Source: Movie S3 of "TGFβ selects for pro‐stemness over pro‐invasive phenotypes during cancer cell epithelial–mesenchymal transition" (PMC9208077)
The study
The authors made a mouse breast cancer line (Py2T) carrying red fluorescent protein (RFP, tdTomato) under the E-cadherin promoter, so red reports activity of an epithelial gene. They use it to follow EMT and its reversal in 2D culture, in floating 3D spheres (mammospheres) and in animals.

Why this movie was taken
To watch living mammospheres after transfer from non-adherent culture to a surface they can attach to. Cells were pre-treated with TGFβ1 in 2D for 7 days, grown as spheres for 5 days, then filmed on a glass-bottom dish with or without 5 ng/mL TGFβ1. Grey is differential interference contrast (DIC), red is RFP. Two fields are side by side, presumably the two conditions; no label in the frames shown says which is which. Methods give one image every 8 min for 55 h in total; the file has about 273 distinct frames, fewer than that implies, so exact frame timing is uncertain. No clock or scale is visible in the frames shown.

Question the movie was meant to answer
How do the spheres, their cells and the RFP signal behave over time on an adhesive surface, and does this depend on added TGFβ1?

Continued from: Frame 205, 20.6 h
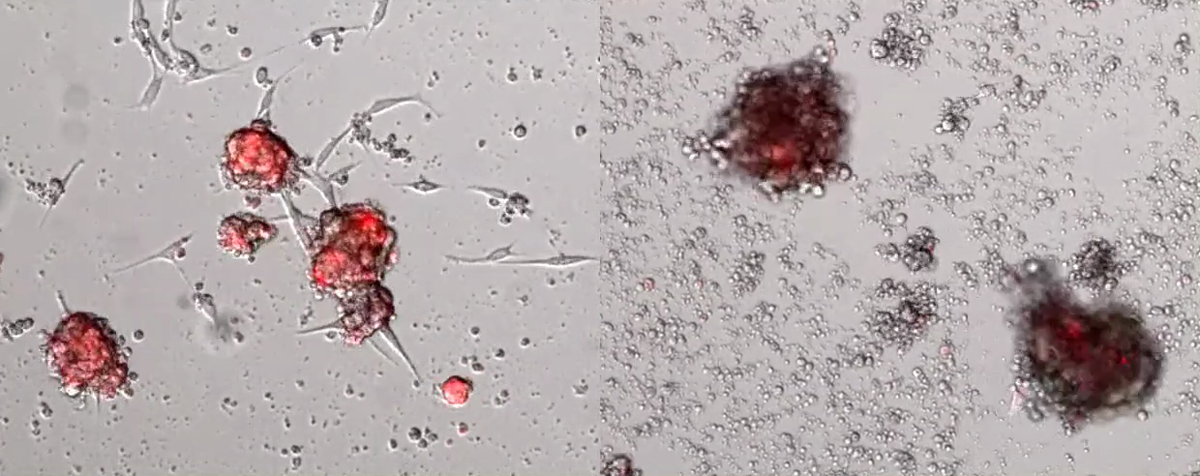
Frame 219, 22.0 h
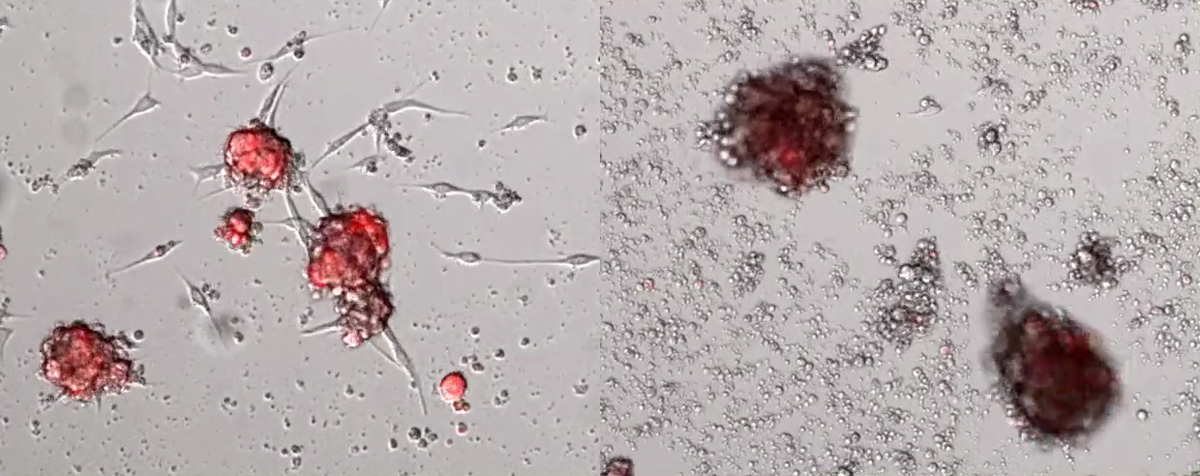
Attachment in the RFP-rich field still allows dispersal without holding every sphere in place. A branched RFP-low cell beyond the upper sphere is separate from 21.1 h and lengthens into a spindle, and another spindle stands alone on the opposite side by 22.0 h. The outlying RFP-high sphere keeps its process until 21.8 h, then loses it as the sphere shifts, consistent with adhesion failing under tension. The small RFP-high cluster draws into a compact ball by 21.5 h, while the RFP-low sphere keeps its long downward process.

In the other field, the large aggregate barely moves until 21.5 h, then swings sharply away from the neighbouring clump. Its RFP-high spots dim only after that turn, too abruptly for promoter shut-off with stable tdTomato, so rotation is likelier. A flat, weakly RFP-positive cell beside it changes shape, then is probably covered by the aggregate. Spreading is therefore possible there, without visible sustained dispersal. A loose clump also reaches the round sphere by 22.0 h.

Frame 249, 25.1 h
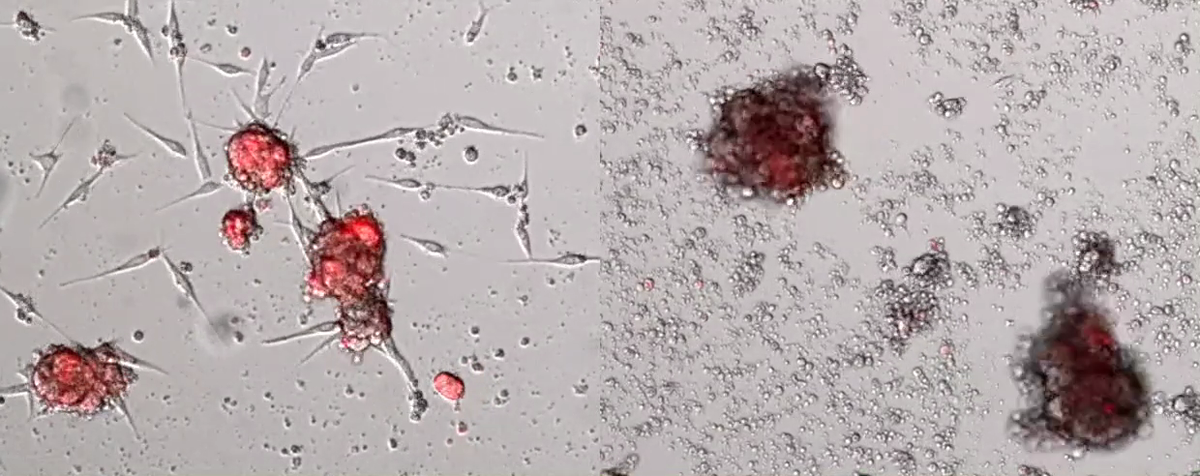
Cells from the RFP-rich spheres are extending onto the glass on more fronts, now including the outlying sphere that lost its grip earlier. Its processes return gradually, and by 25.1 h several radiate from different sides, probably sharing traction among integrin-based adhesions. The upper sphere gains processes on several flanks from 23.1 h, and the RFP-low sphere's side processes lengthen. Both cores remain cohesive. Among the dispersed RFP-low cells, contacts are temporary: two spindles meet tip to tip by 24.1 h, while the older end-to-end pair has parted by 25.1 h. Motility therefore continues without these cells reassembling into a sheet.

In the other field, the large aggregate makes a full clockwise turn between about 23.6 and 24.2 h: its trailing lobe sweeps right round and returns to where it began, so nothing is anchoring it firmly to the glass. Passive stirring could drive this as easily as cell traction. Its RFP-high spots reappear by 22.5 h and move with each turn, so rotation explains the sudden changes. It does not explain everything: by 25 h the aggregate's brightest signal is roughly a third or more below its level at 18 h, even though a whole revolution has been seen. The bright cells may be sinking into the mass, or their reporter may be fading. The round sphere still shows no lasting outgrowth.

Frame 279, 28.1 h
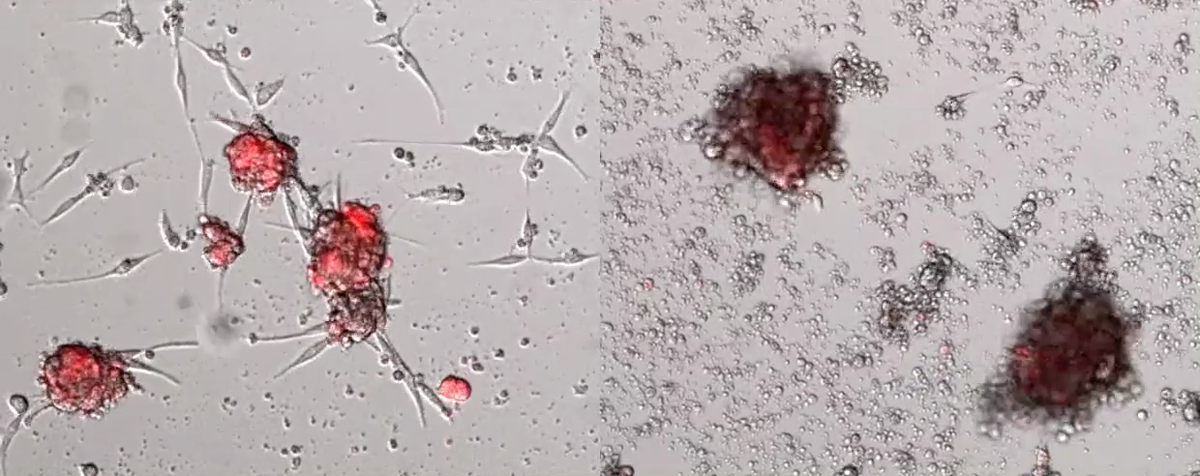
Cells in the RFP-rich field now extend from clusters that had stayed compact, while an established outgrowth breaks away. The upper sphere's long outgrowth parts from the core around 25.6 to 26.1 h, and its cells remain on the glass as spindles. The small RFP-high cluster loosens abruptly by 26.1 h and later extends processes toward the upper sphere and away from it. It looks dimmer, but spreading and rearrangement could cause this without promoter shut-off. Long processes from the outlying RFP-high and RFP-low spheres approach each other after 26.6 h, perhaps because both keep integrin-based traction.

In the other field, the large aggregate reorients repeatedly, and its RFP-high spots shift with it. It contacts a neighbouring clump by 27.1 h, yet keeps turning, so that contact does not anchor it. A flat or elongated, weakly RFP-positive cell reappears beside it, supporting the idea that it was covered. A small clump near the round sphere has a fine process by 28.1 h, so limited spreading persists.

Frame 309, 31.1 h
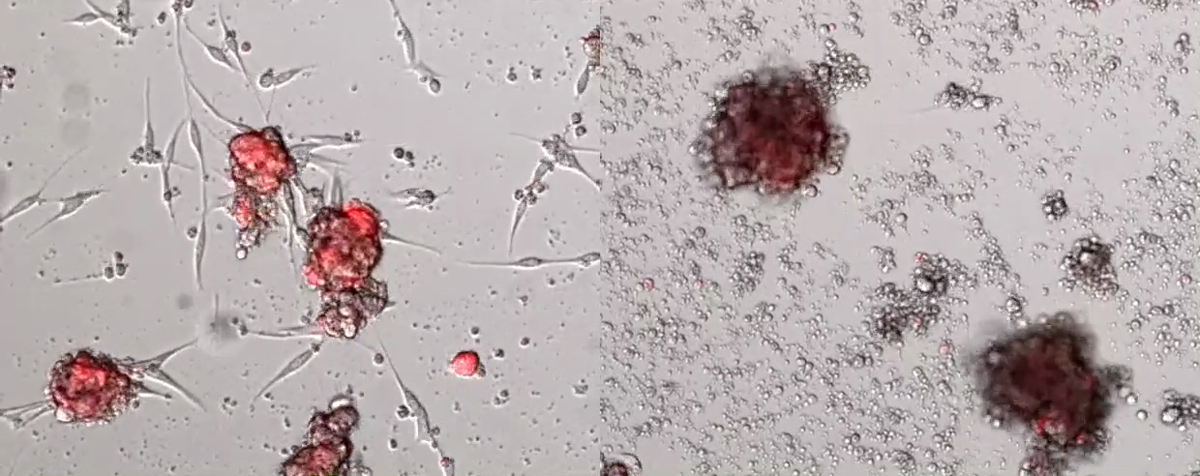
Contacts under tension now merge some clusters and fail elsewhere. In the RFP-rich field, the small RFP-high cluster stays tethered to the upper sphere until 29.6 h, then jumps against it by 30.1 h. Contraction along the tether, helped by release of its grip on the glass, is the likely cause. The upper sphere gains sideways processes at about the same time, and spindles below the RFP-low sphere stand apart from it by 31.1 h. The long process from the outlying sphere shortens without forming a lasting bridge to the RFP-low sphere, though others persist. Another RFP-positive cluster enters by 30.1 h.

In the other field, the large aggregate stays against the neighbouring clump until 30.1 h, separates by 30.6 h and swings away, so that contact was again weak. Its RFP-high spots turn with it. A string of small cells gathers into a compact knot by 29.6 h, and a slender cell rejoins its clump by 30.6 h, so cohesion still outcompetes spreading there.

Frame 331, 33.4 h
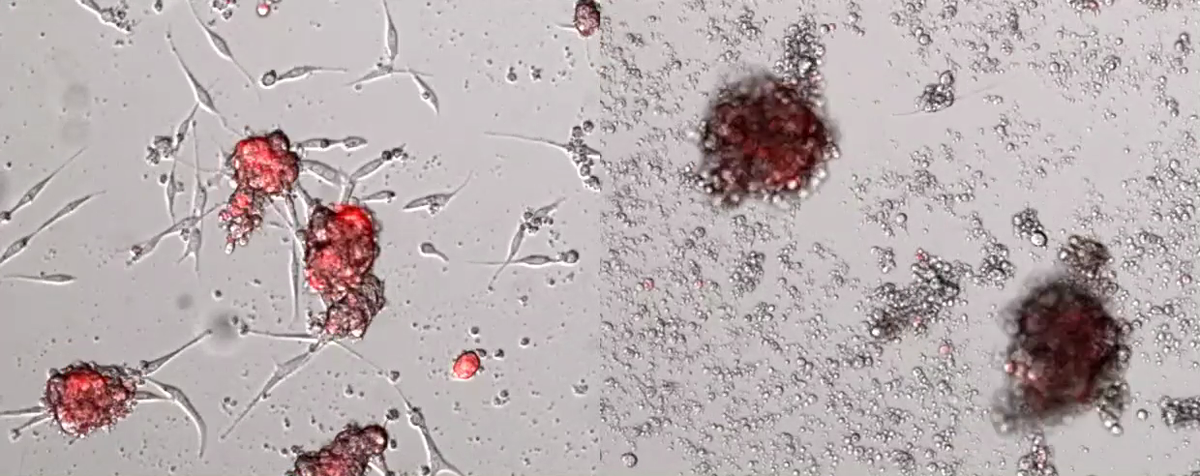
Cells bound to the RFP-rich spheres are moving outward along their sideways processes. By 33.4 h several RFP-low spindle bodies flank the upper sphere, thinly tethered or nearly free, while its core stays rounded and RFP-high. The recently joined RFP-high cluster stays attached, though bright rounded cells appear at its tip from 31.5 h and a long process reaches past it by 32.7 h, so merging did not end outgrowth nearby. Away from the spheres, a small rounded group gives way to a spindle by 31.5 to 31.8 h, and a ragged cell also stretches out. Integrin-based spreading thus continues without sheet formation.

In the other field, the large aggregate turns slowly, then swings sharply between 32.3 and 32.7 h and meets the clump above by 33.4 h, still weakly anchored. Pale RFP-positive spots remain at its flank, but its original RFP-high patch has faded: the brightest signal is now less than half its level over the first 15 h, and repeated turns have not brought it back, so viewing angle alone cannot explain the loss. The aggregate's average RFP is almost unchanged, which favours bright cells being buried or spread through the mass over a general promoter shut-off. The small clump near the round sphere retracts its fine process by 32.7 h and extends again by 33.4 h, so spreading remains reversible.

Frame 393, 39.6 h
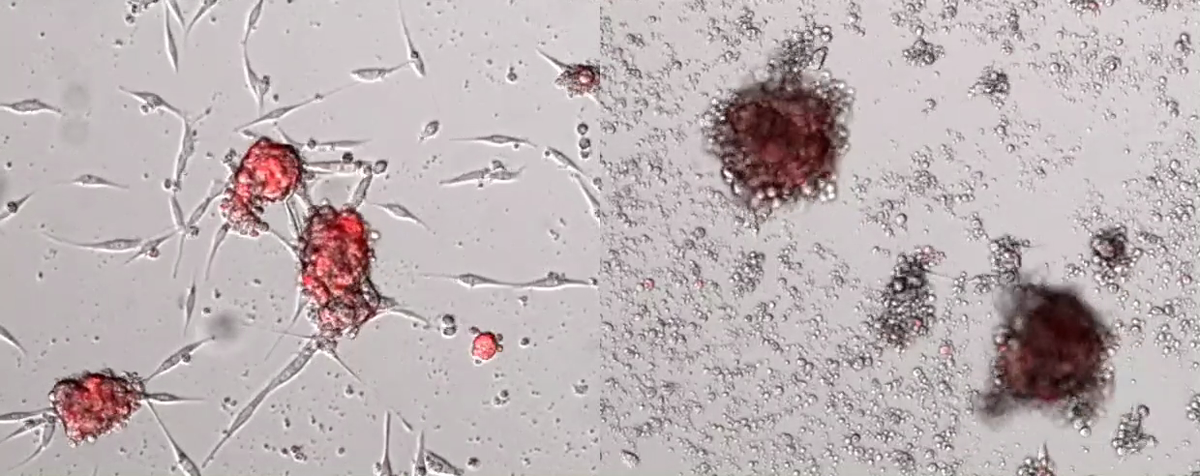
Cells in the RFP-rich field keep dispersing as spindles, and a small RFP-high body shows that strongly reporting cells can spread too. It stays rounded until 35.5 h, flattens into a pointed, multi-protrusion shape by 36.5 to 37.5 h, then contracts and is round and bright again by 39.6 h. Its RFP looks paler while spread and recovers within about two hours, so thinning is likelier than promoter switching; this supports caution about dimming in spreading clusters. The outlying sphere's curved outgrowth gives way to several processes by 37.5 h. Elsewhere two RFP-low spindles lie end to end from 36.5 h, still without forming a sheet.

In the other field, a small clump reaches the large aggregate by 36.5 h and extends fine processes, longest at 38.6 to 39.6 h, including one toward the neighbouring loose clump. Some cells there can therefore probe or tether, but none clearly disperses. The aggregate turns less after 36.5 h, perhaps partly anchored. Rounded cells fringe the round sphere more prominently, perhaps loosening or dying.

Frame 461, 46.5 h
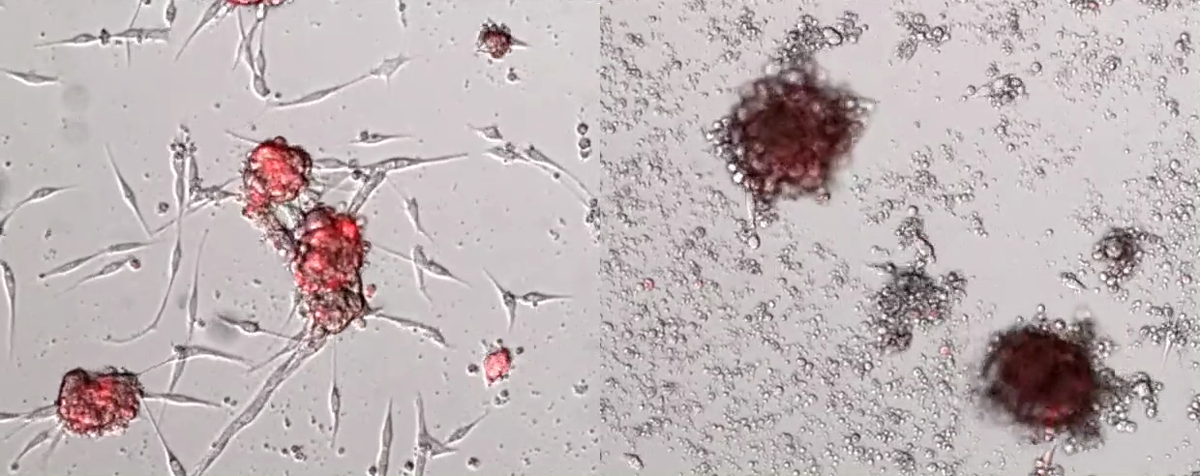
Spindle-shaped cells around the RFP-rich spheres keep cycling between spread and rounded states. The end-to-end pair gives way by 42.0 h to rounded cells in the same area, and branched cells occupy it by 44.2 to 46.5 h. The small RFP-high body stays round until about 43.1 h, then becomes pointed and paler by 46.5 h, repeating its earlier spreading cycle. The cluster joined to the upper sphere is drawn in between it and the larger sphere, probably by contractile tethers, while both cores remain RFP-high.

In the other field, the small clump spreads by 42.0 h, bridges to the loose clump, and stretches into a string by 43.1 to 44.2 h. By 45.4 h most of it has apparently recoiled into the loose clump, leaving one rounded cell behind that is short and slender by 46.5 h; tension probably overcame the string's grip, and the cell left behind is taking hold again. The aggregate shifts away, weakening my partial-anchoring idea. The round sphere keeps a short process below it, but no sustained dispersal follows.

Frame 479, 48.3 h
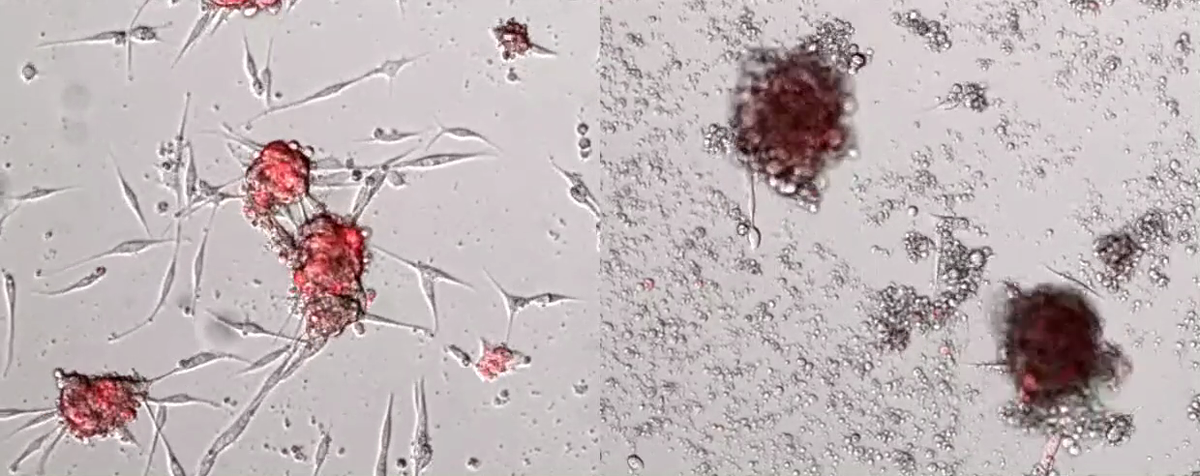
Attachment is now gaining ground in the RFP-low field, although its spheres still hold together. A compact cell near the small clump spreads from 46.8 h into a long, thin RFP-low spindle and keeps that shape to 48.3 h. Another thin cell flattens beside the loose clump. The large aggregate turns and shifts, mostly from 46.8 to 47.4 h, then shows a fine process on one flank from about 47.7 h. An RFP-positive elongated cell stays at its base, so reporter activity there does not preclude spreading. The round sphere's short process becomes a long tether as the sphere moves while the cell at its tip stays put, so stretching probably contributes alongside active extension.

In the RFP-rich field, the small RFP-high body develops more protrusions, and the cluster that entered later extends processes from about 47.1 h. Elsewhere one spindle rounds by 47.4 h, and a long chain of spindles shortens abruptly by 48.0 h, probably as adhesions release. Both cores remain RFP-high.

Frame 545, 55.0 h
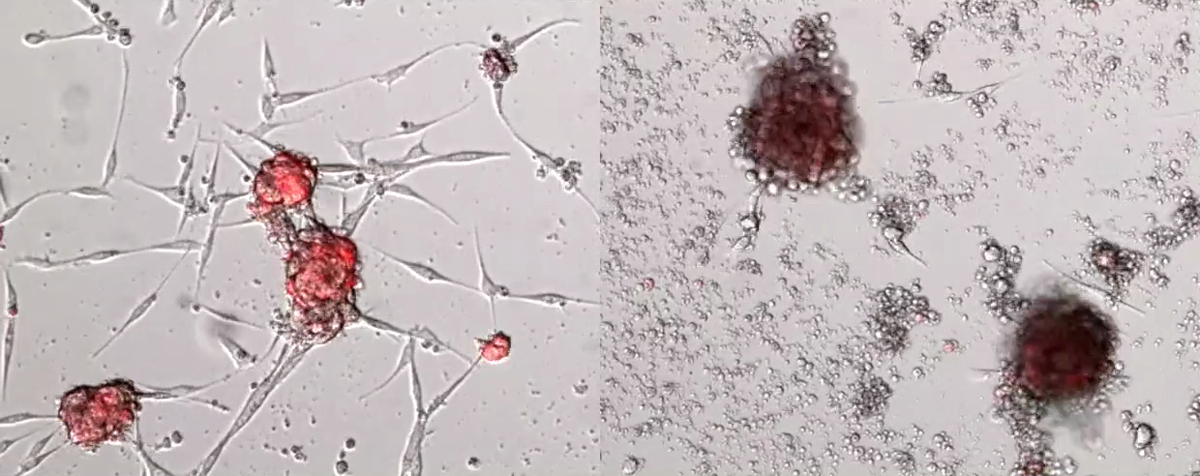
The RFP-rich spheres end the movie with cohesive, still RFP-high cores surrounded by RFP-low spindles that touch end to end but form no sheet. The cluster that entered later sends long processes toward a chain of spindles and toward another cell group by 55.0 h. The small RFP-high body rounds by 50.6 h, stretches out and pales by 52.8 h, then is compact and bright again by 55.0 h, further evidence that its dimming reflects thinning.

In the other field, the thin spindle near the small clump stays spread throughout, and a clump beside the round sphere extends fine processes by 52.8 h that persist. The large aggregate's flank outgrowth lengthens by 51.7 h, then is lost by 52.8 h, while a loose clump joins its upper edge. The round sphere's tether gives way to short-processed cells.

Adhesion thus permits spreading in both fields but wide dispersal in only one. TGFβ status remains unassigned: spindle dispersal would fit continued signalling, but the RFP-high cores do not show uniform E-cadherin promoter repression.

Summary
Mammosphere behaviour here reflects a contest between cell-cell adhesion and traction on glass, with cell division adding to what escapes. The RFP reporter shows E-cadherin promoter activity with a lag, because tdTomato is stable. In the RFP-rich field, a few cells already extend at 0 h. Outgrowths persist by 7.9 h, and the first flank spindle breaks free by about 10.1 h. Some cells on the glass round up, split and respread (about 2.3, 10.9 and 11.6 h). Single RFP-low spindles become common by 18.2–31.1 h and form a loose network by 55 h, without a sheet. Meanwhile the upper and larger spheres draw together, their separation nearly halving, probably through contractile tethers, and cores stay cohesive and RFP-high. In the other field, large RFP-low spheres with local bright patches remain intact and poorly anchored; the large aggregate even makes a full turn at 23.6–24.2 h. Its few escaping cells also divide (3.2 and 19.9 h), but most outgrowths recoil. A few thin cells stay spread after about 47 h, but wide dispersal never follows. Integrins and actomyosin are the likely machinery, but neither is labelled.

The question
The movie answers this partly. It clearly shows two behaviours: dispersal of RFP-low spindles around persistent RFP-high cores, and cohesive RFP-low spheres with little spreading. The frames at 0, 18.2, 31.1 and 55 h show this best. Neither field shows a field-wide RFP switch, whereas the authors' reversal movie (S2) shows the red-covered area rising about fourfold. There is a slow fade: about 10% in mean core signal in the RFP-rich field (a few per cent of pixels are saturated), about 30% in the round sphere, and the aggregate's bright patch is lost from about 20 to 33 h while its mean holds. Bleaching, burial and promoter decline cannot be separated. The effect of added TGFβ1 cannot be determined, because the fields are unlabelled and the cues conflict: dispersing spindles suggest TGFβ1 in one field, low RFP in the other. Spindles need not mean TGFβ1 is present, since long-treated Py2T cells took about 18 days to revert after withdrawal (PMC3492491). The fields also differed in sphere size, RFP and debris at 0 h, with one field each, so even labels would not establish cause.

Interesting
First, dispersed cells are RFP-low while their source cores stay RFP-high (18.2–55 h). Thinness alone does not explain this: the small RFP-high body stays clearly RFP-positive when flattened, while spindles average close to background. RFP-low cells may leave preferentially, or cells may lose promoter activity after leaving, with division diluting the reporter. The pattern is clear, the cause uncertain. Track single cells and their daughters with a constitutive second fluorophore, then stain for E-cadherin.

Second, that small RFP-high body repeatedly spreads, pales, then rounds and brightens (35.5–39.6 h and 43.1–55 h). In the first cycle its area rises and its mean RFP falls by about a third each while total RFP is unchanged, so thinning causes the paling. Spreading therefore does not require loss of reporter. Confirm confocally, with a destabilised promoter reporter.

Third, the large spheres anchor poorly among abundant debris. Weak adhesion machinery, death-related material covering the glass, or sphere size could limit escape. The association is clear, the cause a guess. Wash and size-match spheres, swap media, stain for death and focal adhesions, and vary the matrix coating.

